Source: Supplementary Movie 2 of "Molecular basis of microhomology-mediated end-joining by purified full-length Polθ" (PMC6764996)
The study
The authors purify human DNA polymerase θ (Polθ), a polymerase and a helicase joined by a disordered central domain, and mutant versions of it, and test in vitro how they handle and join single-stranded DNA (ssDNA).

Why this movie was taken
To watch fluorescent ssDNA in solution with PolθΔcen, a mutant whose central domain is replaced by a short flexible linker. There are no cells. The supplement lists 100 nM Cy3-ssDNA (46 nt according to the paper) and 15 nM PolθΔcen, in end-joining buffer that, for this type of assay, contains no dNTPs. Green is Cy3, so it reports the DNA; the protein is not labelled. Single panel, scanning confocal microscope, 63x objective; time courses used one fixed field. Recording was continuous after protein was added; the printed clock (h:min:s) runs from 0 to about 10 min 19 s. Scale bar 50 µm.

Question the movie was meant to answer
How is the Cy3-ssDNA distributed in the field in the presence of PolθΔcen, and does this change over time?

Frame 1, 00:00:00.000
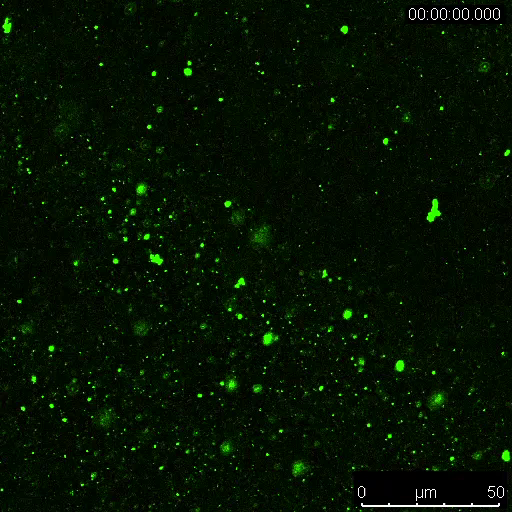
PolθΔcen is meeting short single-stranded DNA in a cell-free mix, and much of the visible DNA is already gathered into particles at clock zero. In cells, Polθ repairs double-strand breaks by end-joining: it holds two 3′ ssDNA overhangs together, pairs their short microhomologies and extends them. Its helicase and polymerase domains both bind ssDNA. The isolated helicase domain forms tetramers (PMC4671958) and can bridge two non-complementary strands without ATP (PMC9023281), so the protein could in principle link many strands. Here a short linker replaces the disordered central domain, and without dNTPs the polymerase cannot extend, so the test is of binding and gathering rather than synthesis.

A dissolved 46-mer is only nanometres across and should give an even haze. A faint Cy3 haze is present and may be DNA still in solution, but Cy3 also marks many discrete bodies, from specks at the resolution limit to spots a few micrometres wide, so each larger body must hold very many strands. Specks crowd one side of the field, roughly three times as dense as on the other, so the mixture is not yet uniform. Some bodies are lobed clusters up to about 9 µm long, probably smaller particles that stuck without rounding up. Soft discs and rings are probably particles out of focus. Assembly probably began during mixing, before imaging. The protein is unlabelled and nothing here is protein-free, so its role is inferred.

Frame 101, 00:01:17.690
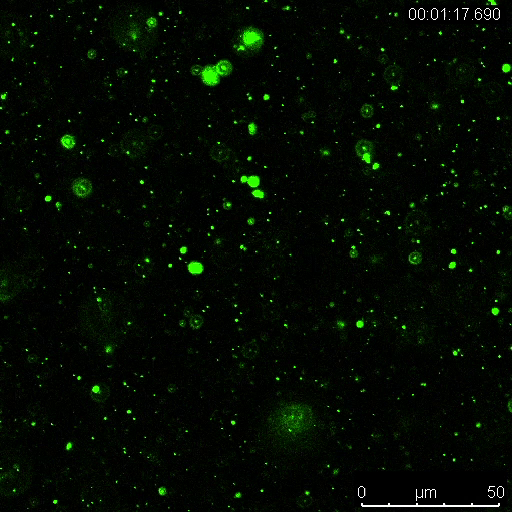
The DNA-rich particles are still suspended in liquid that is settling down after protein addition. In the first 10 s a stream of roughly 20 µm/s, quickly slowing, sweeps the speck-rich patch out of view and leaves a more even scatter; by about 25 s the flow is near 1 µm/s, so individual bodies can then be followed for tens of seconds.

The clearest change is in the haze between particles, which falls to about a third of its starting level, while specks stay near 330–350 per view and bodies wider than 4 µm stay at about five or six. Capture of dissolved strands, plausibly by PolθΔcen acting as a multivalent binder, would lower the haze, but bleaching or dilution by the stream could too. Growth of large bodies is not shown. One lobed body seems to swell from about 4 to 7 µm between roughly 0:50 and 1:07, though its brighter, softer outline suggests it is leaving focus. Several bodies lie side by side without a visible fusion, and some neighbours differ in focus, so they may only overlap in depth. The particles persist throughout, with no general dispersal.

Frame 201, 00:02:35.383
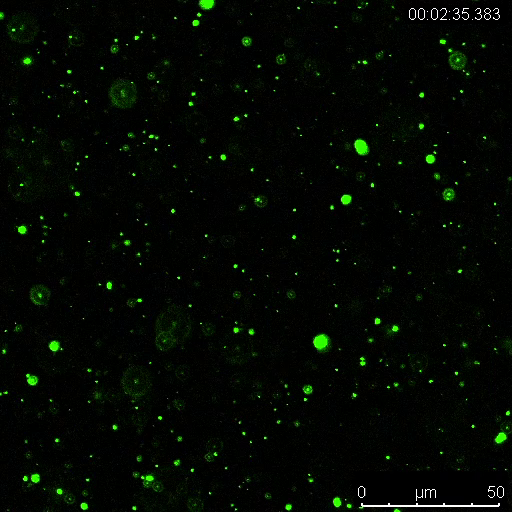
The population of free specks is shrinking, while the larger DNA-rich particles behave as stable assemblies in slow flow. Cy3 specks under about 1 µm fall from some 325 to 200 per view and the haze drops further, whereas particles of 1–2 µm rise slightly and bodies wider than 4 µm stay near five. That fits fine particles joining one another or being captured, plausibly through strands bridged by PolθΔcen, although bleaching of the weakest specks could contribute.

No single body shows clear growth. Flow of roughly 1 µm/s lets two of them be followed for over a minute: each stays about 3–4.5 µm wide whenever it is sharp, so its DNA is retained. Both soften into ringed discs and sharpen again more than once, which supports the view that discs and rings are out-of-focus particles. It also means depth changes to and fro rather than by steady sinking. Three neighbours travel together for a while, shift relative to one another and remain separate, so proximity alone does not bring rapid fusion. Slow exchange of strands or protein would be invisible here.

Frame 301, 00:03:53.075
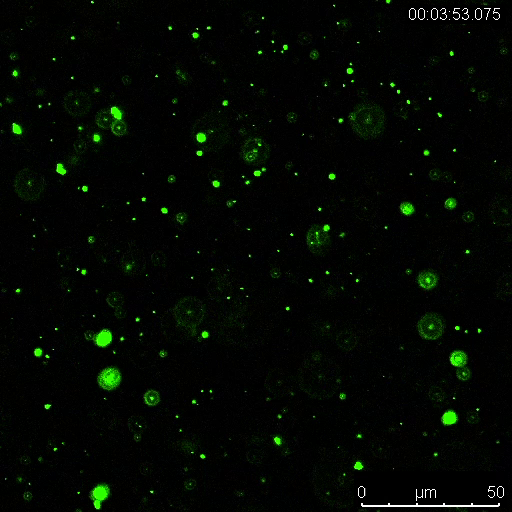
The DNA-rich particles remain stable suspended assemblies, and what moves them is still mainly the liquid. Neighbours travel in roughly the same direction at about 1.5–2 µm/s, somewhat faster than before, so the field again holds a largely new set of particles.

A two-lobed body about 5 µm long can probably be followed for nearly 40 s. It seems to tumble but keeps its lobes instead of rounding up, which suggests that particles can adhere while their contents rearrange slowly, as in a cross-linked aggregate rather than a very fluid droplet. PolθΔcen holding several strands could supply such links, though the unlabelled protein cannot show this. Two larger bodies, about 6–8 µm across, drift together for some 26 s, still more than 10 µm apart, with no clear growth; the softening of one fits a change in depth.

Fine specks look sparser now, but uptake into larger bodies cannot be separated from local turnover or sinking.

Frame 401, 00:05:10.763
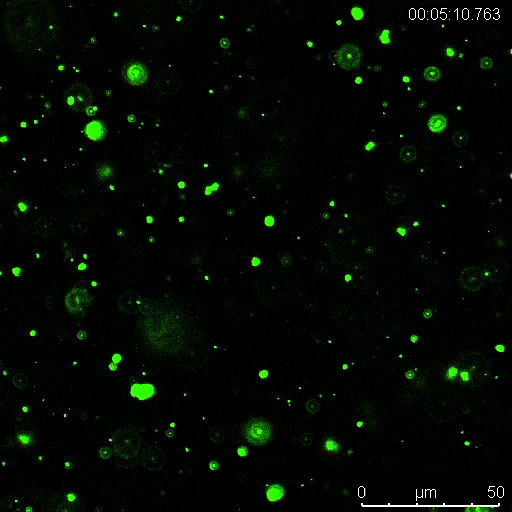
The PolθΔcen–DNA assemblies still do not disperse, and lobed, adherent aggregates are now prominent among them. One in the current frame is about 9 µm across, packed with Cy3-DNA and outlined by several bulges, as if smaller particles had stuck without merging. Bodies wider than 4 µm roughly double, from about 6 to 12 per view, while specks fall a little further. This is the first sign of coarsening in the larger bodies, though it is not proof.

The carrying flow quickens from about 2 to roughly 5 µm/s, replacing nearly the whole population, so the newcomers may simply come from elsewhere. Two neighbouring lobed clusters enter overlapping at about 4:42, then part from roughly 6 to 17 µm between centres by 4:58, without shedding visible pieces or rounding up. Their overlap was a pass, probably at different depths, yet each holds together, which again suggests cohesive, slowly rearranging contents.

Particles this large diffuse only about a micrometre in several seconds, so flow probably brings them together, and DNA bridged by PolθΔcen may then hold some of them. No collision leading to attachment can be followed here.

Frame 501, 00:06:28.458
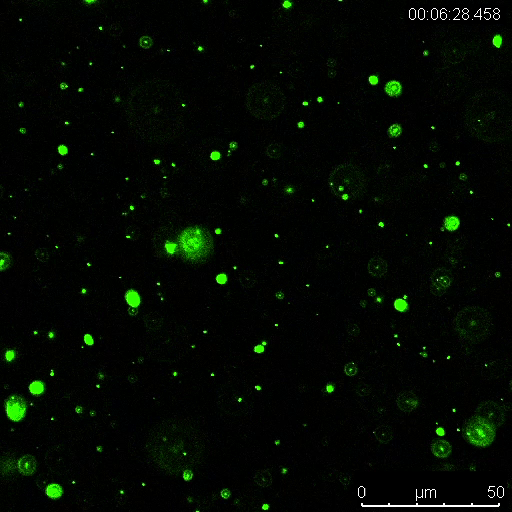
The PolθΔcen–DNA aggregates keep drifting, and one now offers the first candidate for growth by collision. A lobed, Cy3-rich cluster can probably be followed for some 26 s while a smaller neighbour closes from about 10 to 6 µm between centres. They then appear in contact for at least 13 s as the pair turns. That would fit sticking through DNA strands bridged by PolθΔcen, but overlap in depth is not excluded.

Flow probably supplies such encounters. Particles move in a common direction, but at about 3.5–4.5 µm/s depending on the body, as expected if liquid layers slide past one another, so some catch up with others. Collision alone does not guarantee coalescence: an oval body about 5 µm long, probably trackable for nearly 40 s, stays compact without clear growth. A large bright body softens into a broad disc as it leaves focus, not by dispersing. With this turnover, population-wide coarsening remains unproven.

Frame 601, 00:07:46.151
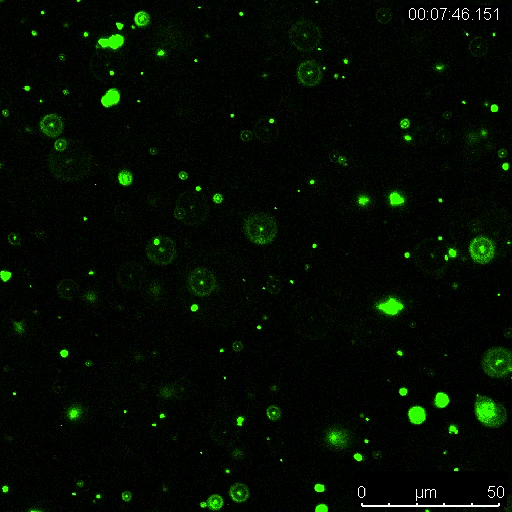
The PolθΔcen–DNA particles mostly slide past one another in the sheared flow, and one near-contact now looks like a pass rather than a capture. The compact body beside the large soft-edged one probably moves at about 4.7 µm/s against 3.5 µm/s for its neighbour: it overlaps it, then lies about 20 µm ahead as the larger body sharpens into focus. Different layers of liquid at different depths would produce this, so my earlier candidate for growth by collision is weaker, because apparent contact can be overlap in depth.

The aggregates themselves hold together. A pointed, Cy3-rich cluster about 10 µm long can probably be followed for 26 s at roughly 5 µm/s without rounding up or visibly shedding pieces. That again fits strands cross-linked into a slowly rearranging solid, plausibly by PolθΔcen. A larger lobed aggregate, at least about 13 µm long and cut off by the field edge, crosses near 7:16, and specks fall from about 90 to 65 per view. Both fit slow coarsening, but turnover of the field leaves this unproven. The haze between particles, which had been falling or flat, has begun to rise; more dissolved DNA, out-of-focus light or detector settings could each explain it.

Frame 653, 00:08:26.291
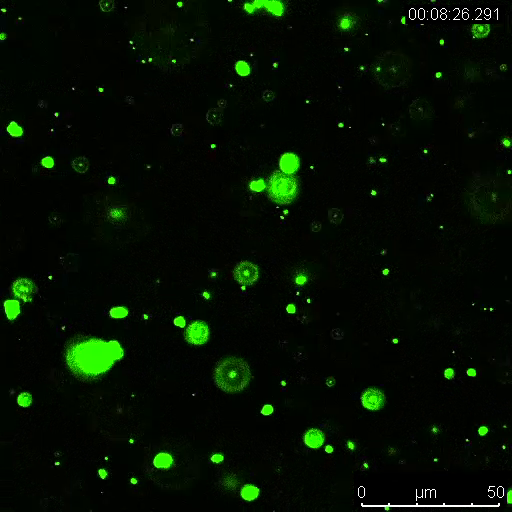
The PolθΔcen–DNA mixture has assembled far larger aggregates than any clearly seen earlier. The largest, a Cy3-rich body about 20 µm long with a knob at one end, drifts in at nearly 4 µm/s during the last 10 s, so its growth happened out of view. Defocus inflates its soft outline, but the knob suggests smaller particles stuck together without rounding up. A lobed cluster about 14 µm long crosses nearby, and large bodies become commoner from about 8:05. This strengthens the case for coarsening through repeated sticking, plausibly by PolθΔcen bridging strands, although sampling or size sorting by flow and sinking could also bring such bodies in.

The apparent three-body cluster is probably not a joining event. Its largest member moves at about 3.5 µm/s and softens out of focus, while its two neighbours, at roughly 4 and 5 µm/s, gain on it. They are more likely passing at different depths. Visible DNA remains in particles, with no general dispersal.

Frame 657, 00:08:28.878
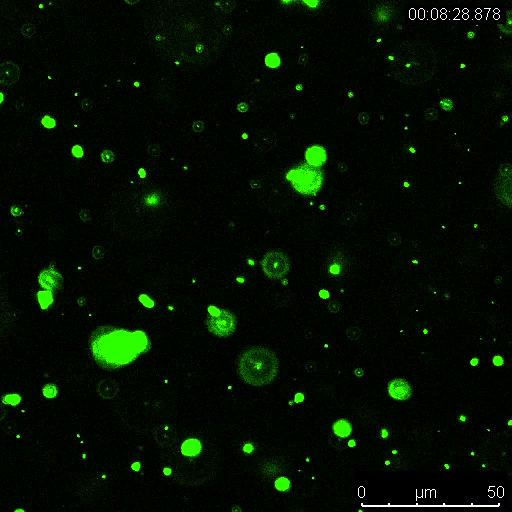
The PolθΔcen–DNA aggregates did not visibly grow or break up in these 2.6 s; the liquid carried them about 9–13 µm, and that short step settles some apparent contacts. The small lobed member of the three-body cluster moves at nearly 5 µm/s and now overlaps its larger, softer neighbour, which moves at about 3.6 µm/s. Another small body overtakes and overlaps a soft disc at nearly the same two speeds. Persistent speed differences and differing focus suggest bodies passing at separate depths, as inferred before, though capture can be judged only if they later move apart or stay together.

An elongated body, apparently two-lobed midway, turns through roughly 40° while keeping its length, as a cohesive aggregate would in sheared liquid. The 20 µm body likewise keeps its knob at about 4 µm/s, so its parts probably are attached. Both fit strands firmly cross-linked, plausibly by PolθΔcen, although 2.6 s is too short to exclude slow rearrangement.

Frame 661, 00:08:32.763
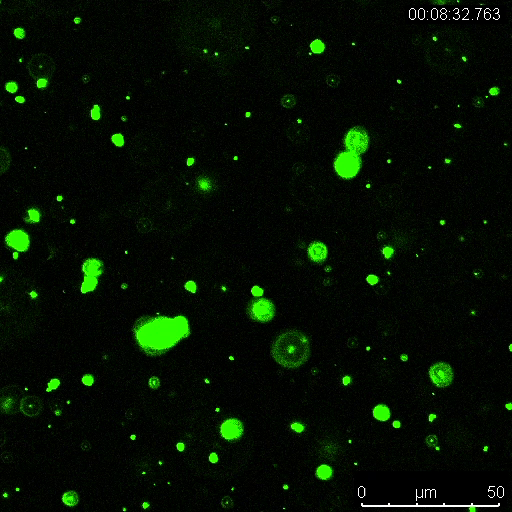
The PolθΔcen–DNA aggregates are still being carried and turned by sheared liquid, with no clear growth, and one apparent contact resolves as a pass. The small body overlapping a soft disc moves at about 4.5 µm/s against 4.0, and their centres separate from about 5 to 7 µm, so this overlap did not produce lasting attachment.

The larger two members of the three-body cluster instead share a speed of about 4 µm/s and stay about 9 µm apart. My view that they were passing is therefore weaker for this pair. However, one sharpens as the other softens, so they could be an attached pair tilting or separate bodies at different depths. Their small companion disappears into the larger outline; saturated Cy3 signal prevents distinguishing overlap from merging.

The elongated body now looks short and pointed, probably foreshortened by tumbling. The 20 µm aggregate keeps its knob, again fitting firm attachment, plausibly through protein-bridged strands.

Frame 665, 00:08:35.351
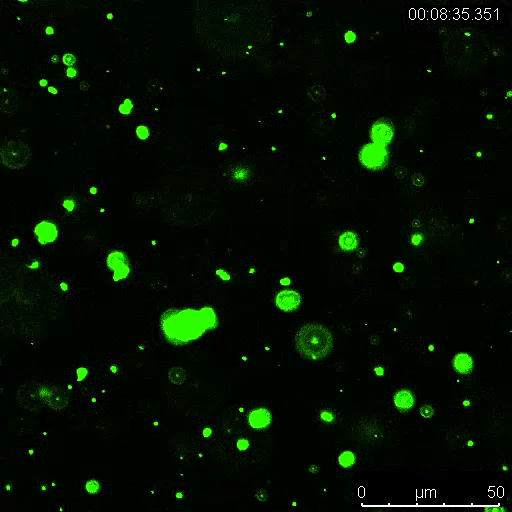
The PolθΔcen–DNA aggregates keep turning as cohesive bodies in the sheared liquid, without clear growth or break-up. The elongated body that looked short and pointed lengthens again and shows two lobes about 6 µm from end to end, so its shortening was foreshortening by tumbling, not contraction. The 20 µm aggregate also keeps its knob at about 4 µm/s. Both fit firmly cross-linked strands, plausibly held by PolθΔcen.

The two large bodies of the former trio still share nearly 4 µm/s and stay about 9 µm apart, slightly favouring an attached pair, though neighbours in one liquid layer would look the same. The small body that had separated from a soft disc now keeps pace with it, about 7 µm between centres, but a gap shows between them, so there is still no visible join. Elsewhere, an irregular cluster gains on the rounder body it overlaps, at roughly 4.6 against 3.6 µm/s, which could be a pass or a joined pair rotating.

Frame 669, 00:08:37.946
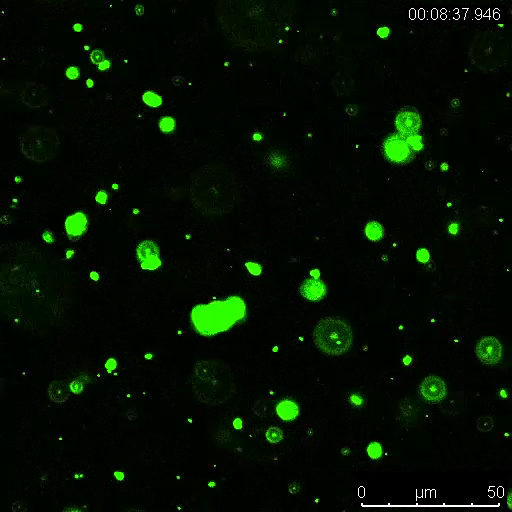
The PolθΔcen–DNA aggregates keep tumbling through sheared liquid, and another apparent merger proves to be a pass. The small body hidden behind the former trio's largest member reappears on its far side as a separate lobed particle, so overlap in depth, not fusion, explains its disappearance. The two larger members no longer keep quite the same pace, at roughly 3.9 and 3.4 µm/s, and their centres part from about 9 to 10.5 µm; this weakens my earlier leaning toward an attached pair.

The largest aggregate still carries its knob and is about 20 µm long, now with sharper edges, so defocus contributed little to that length. Its intact shape fits firmly cross-linked strands, plausibly held by PolθΔcen.

The irregular cluster and the rounder body it overlaps now move together at about 4.5 µm/s, making a joined pair somewhat likelier, though their different focus leaves this open. The small body beside the soft disc closes its visible gap, but contact is too brief to show capture.

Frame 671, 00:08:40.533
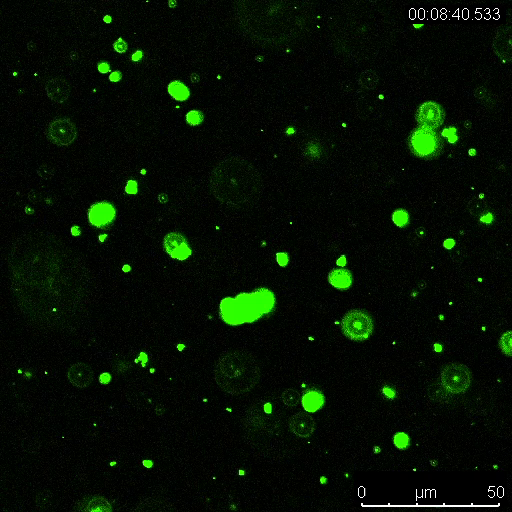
The PolθΔcen–DNA aggregates show no clear growth or break-up, and two more apparent contacts end as passes in the sheared liquid. The former trio's small lobed member, moving at about 5 µm/s, now lies clear ahead of the largest one, at about 4 µm/s. A compact body that touched a small ringed disc also pulls away, from about 4 to 7 µm between centres. Encounters seem frequent, but most visible overlaps do not capture.

The 20 µm aggregate keeps its length while its edge resolves into several rounded bulges. It therefore looks like several joined particles rather than one body with a single knob, fitting growth by sticking without fusion, plausibly through protein-bridged strands.

The irregular cluster shifts further across its rounder neighbour, at roughly 4.5 against 4.0 µm/s, so I no longer favour a joined pair. The small body beside the sharpening disc still keeps pace, but a narrow gap reopens, so capture remains unproven.

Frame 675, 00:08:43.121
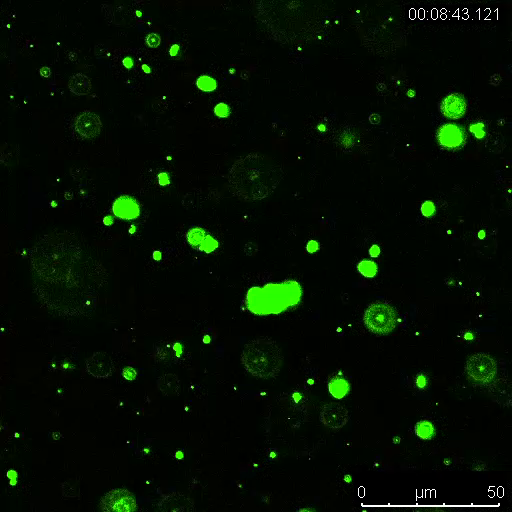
The PolθΔcen–DNA aggregates are still sorted by the shear rather than joining, and the remaining candidate pairs now come apart. The two large members of the former trio show a dark gap, their centres about 11 µm apart at roughly 3.5 and 3.7 µm/s, so my earlier leaning toward an attached pair looks wrong. The irregular cluster has pulled further from its rounder neighbour, from about 3.5 to 5.5 µm between centres, as expected for a pass at different depths. A fine speck overlapping a large ringed disc also slides clear at about 5 µm/s.

The 20 µm aggregate, by contrast, keeps its length and bulges as it turns slightly at nearly 4 µm/s, fitting strands firmly cross-linked, plausibly by PolθΔcen. Durable joining is therefore probably infrequent compared with optical overlap, and the largest aggregates may have formed elsewhere or over many minutes. The small body beside the now-sharp disc stays about 7 µm away, still without clear attachment.

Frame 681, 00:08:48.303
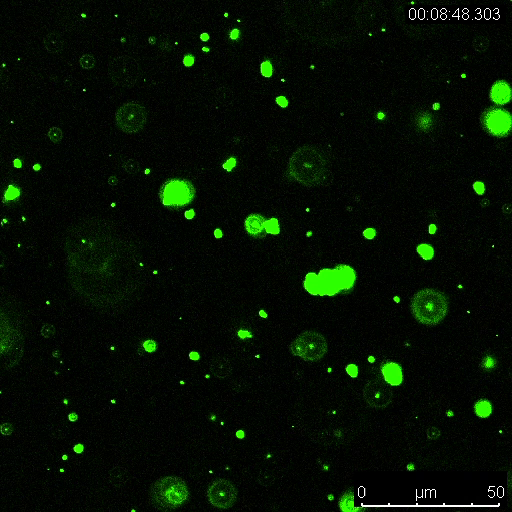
The PolθΔcen–DNA aggregates are still being turned and sorted by the sheared liquid, with no clear growth or break-up. A two-lobed body about 5–6 µm long swings through roughly a right angle, looking compact midway and then regaining its length. The 20 µm aggregate, at about 4 µm/s, keeps nearly that length while its outline resolves into at least three rounded lobes. Both behaviours fit particles firmly stuck by cross-linked strands, plausibly through the protein, without fusing.

One earlier reading needs softening: the irregular cluster and its rounder neighbour have stopped drawing apart. They stay about 5–6 µm apart while their axis turns some 30°, so a joined, tumbling pair is again possible. The former trio's two large members also keep pace at about 3.4 µm/s, leaving their relation open. A small body moving at roughly 4.4 µm/s probably now overlaps a large bright one moving at 3.7; as with earlier overlaps, a pass in depth is likelier than capture.

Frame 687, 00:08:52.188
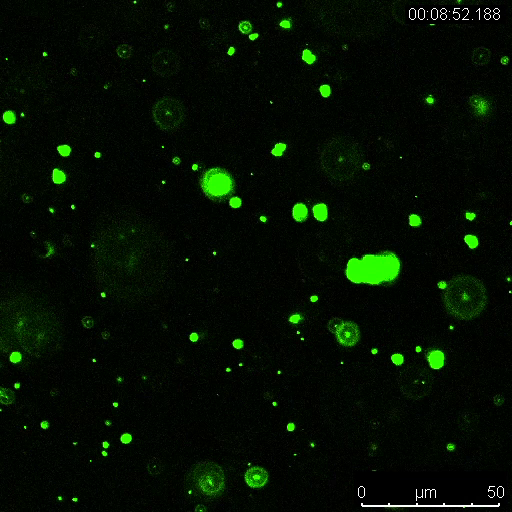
The PolθΔcen–DNA aggregates remain cohesive and carried in sheared liquid, with no clear growth or break-up. The irregular cluster and its rounder neighbour now show a clear dark gap, their centres about 7.5 µm apart, at roughly 4.7 and 4.4 µm/s. Because the rounder body has sharpened and both are in focus, my renewed suggestion of a joined pair now looks unlikely.

The 20 µm aggregate, at about 4.2 µm/s, keeps its length and end lobe, although its other lobes blur as its edge softens. A body that looked like a smooth oval now shows several bulges, probably through tumbling, so smooth outlines can hide joined particles. Both fit firm cross-linking without fusion, plausibly by PolθΔcen.

A small body at roughly 4.5 µm/s reaches the edge of a disc moving at 3.5; their different focus suggests another pass. The former trio's large members leave the field with their relation unresolved.

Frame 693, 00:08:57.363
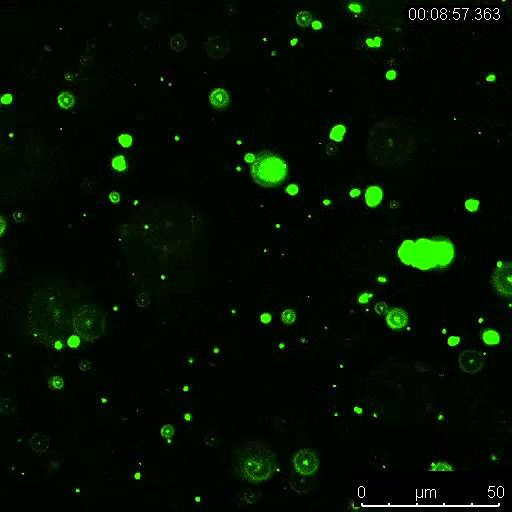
The PolθΔcen–DNA aggregates are still carried in sheared liquid, and overlaps form and dissolve without visible capture. The compact body that touched the large soft-edged one pulls ahead, at about 4.1 against 3.7 µm/s, while a small trailing body reaches that same edge out of focus. A body on the ringed disc's margin also moves further across it, supporting the pass inferred before.

One pair needs reopening. The irregular cluster and its rounder neighbour keep pace at about 4 µm/s, roughly 7 µm apart; the trailing member's outline shrinks to 3–4 µm while the other's enlarges slightly. Tumbling or shifting depth in the optical section explains this better than DNA transfer within seconds. Their gap therefore does not exclude a connection above or below the section, so I was too quick to call joining unlikely.

The 20 µm aggregate keeps its length at about 3.9 µm/s while its rounded lobes sharpen again, as expected of firmly stuck, unfused particles, plausibly bridged by PolθΔcen.

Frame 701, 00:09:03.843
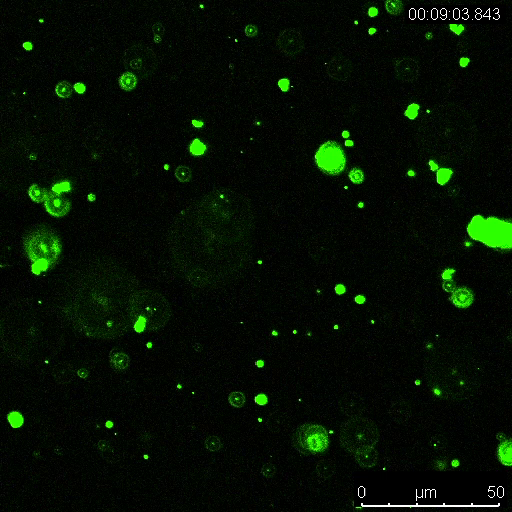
The PolθΔcen–DNA aggregates remain intact while shear in the liquid keeps making and breaking apparent contacts, again without demonstrated capture. Small bodies crossing the upper edge of the large soft-edged aggregate end up clear of it, so that overlap was a pass. A trailing compact body, at about 4.6 µm/s, catches one moving at 3.9, and together they now look like a single two-lobed body. This is how a new join could begin, but it is too recent to distinguish from overlap.

The irregular cluster and its rounder neighbour close from about 7 to 5.5 µm between centres as their axis turns, and their outlines nearly touch. A tilting, joined pair remains possible, as do separate tumbling bodies. A small ringed particle sharpens and then becomes ringed again, confirming movement through focus rather than assembly and dispersal.

The 20 µm aggregate keeps its lobed end at about 3.9 µm/s as it begins leaving the field, fitting firm cross-linking, plausibly through PolθΔcen-bridged strands.

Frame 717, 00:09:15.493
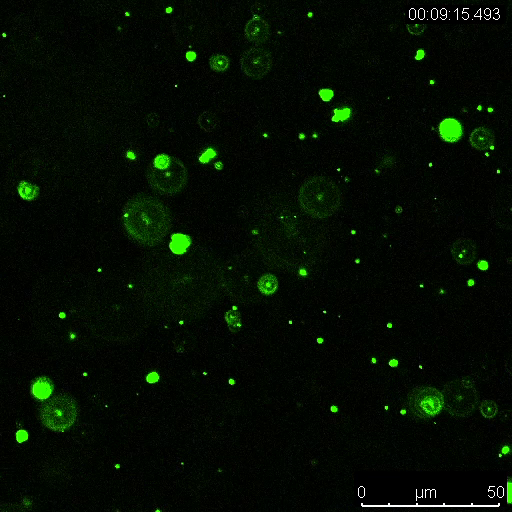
The PolθΔcen–DNA aggregates keep tumbling in sheared liquid, without clear growth or dispersal, and the clearest overlaps again end as passes. The two-lobed body that looked like a possible new join comes apart almost at once: its smaller member lies about 6 µm from the larger by 9:06 and 10 µm ahead by 9:13, as the larger fades into a ringed disc. A lobed cluster touching a large defocused disc also pulls ahead, at roughly 4.4 against 3.4 µm/s, widening their centres from about 7 to 15 µm. In a three-body group, one member draws away from the disc while the trailing one moves onto it, each at its own speed.

The large soft-edged aggregate appears to shrink from about 11 to 8.5 µm as it sharpens, so defocus had inflated its size. It passes from oval to nearly round, probably by tumbling, and shows no lobes, so some bodies may be more compactly packed or partly fused, though saturated Cy3 could hide seams. Another cluster turns to expose several bulges, fitting stuck particles, plausibly linked by protein-bridged strands.

The irregular cluster and its neighbour leave the field apparently touching, their attachment unresolved; the 20 µm aggregate also leaves.

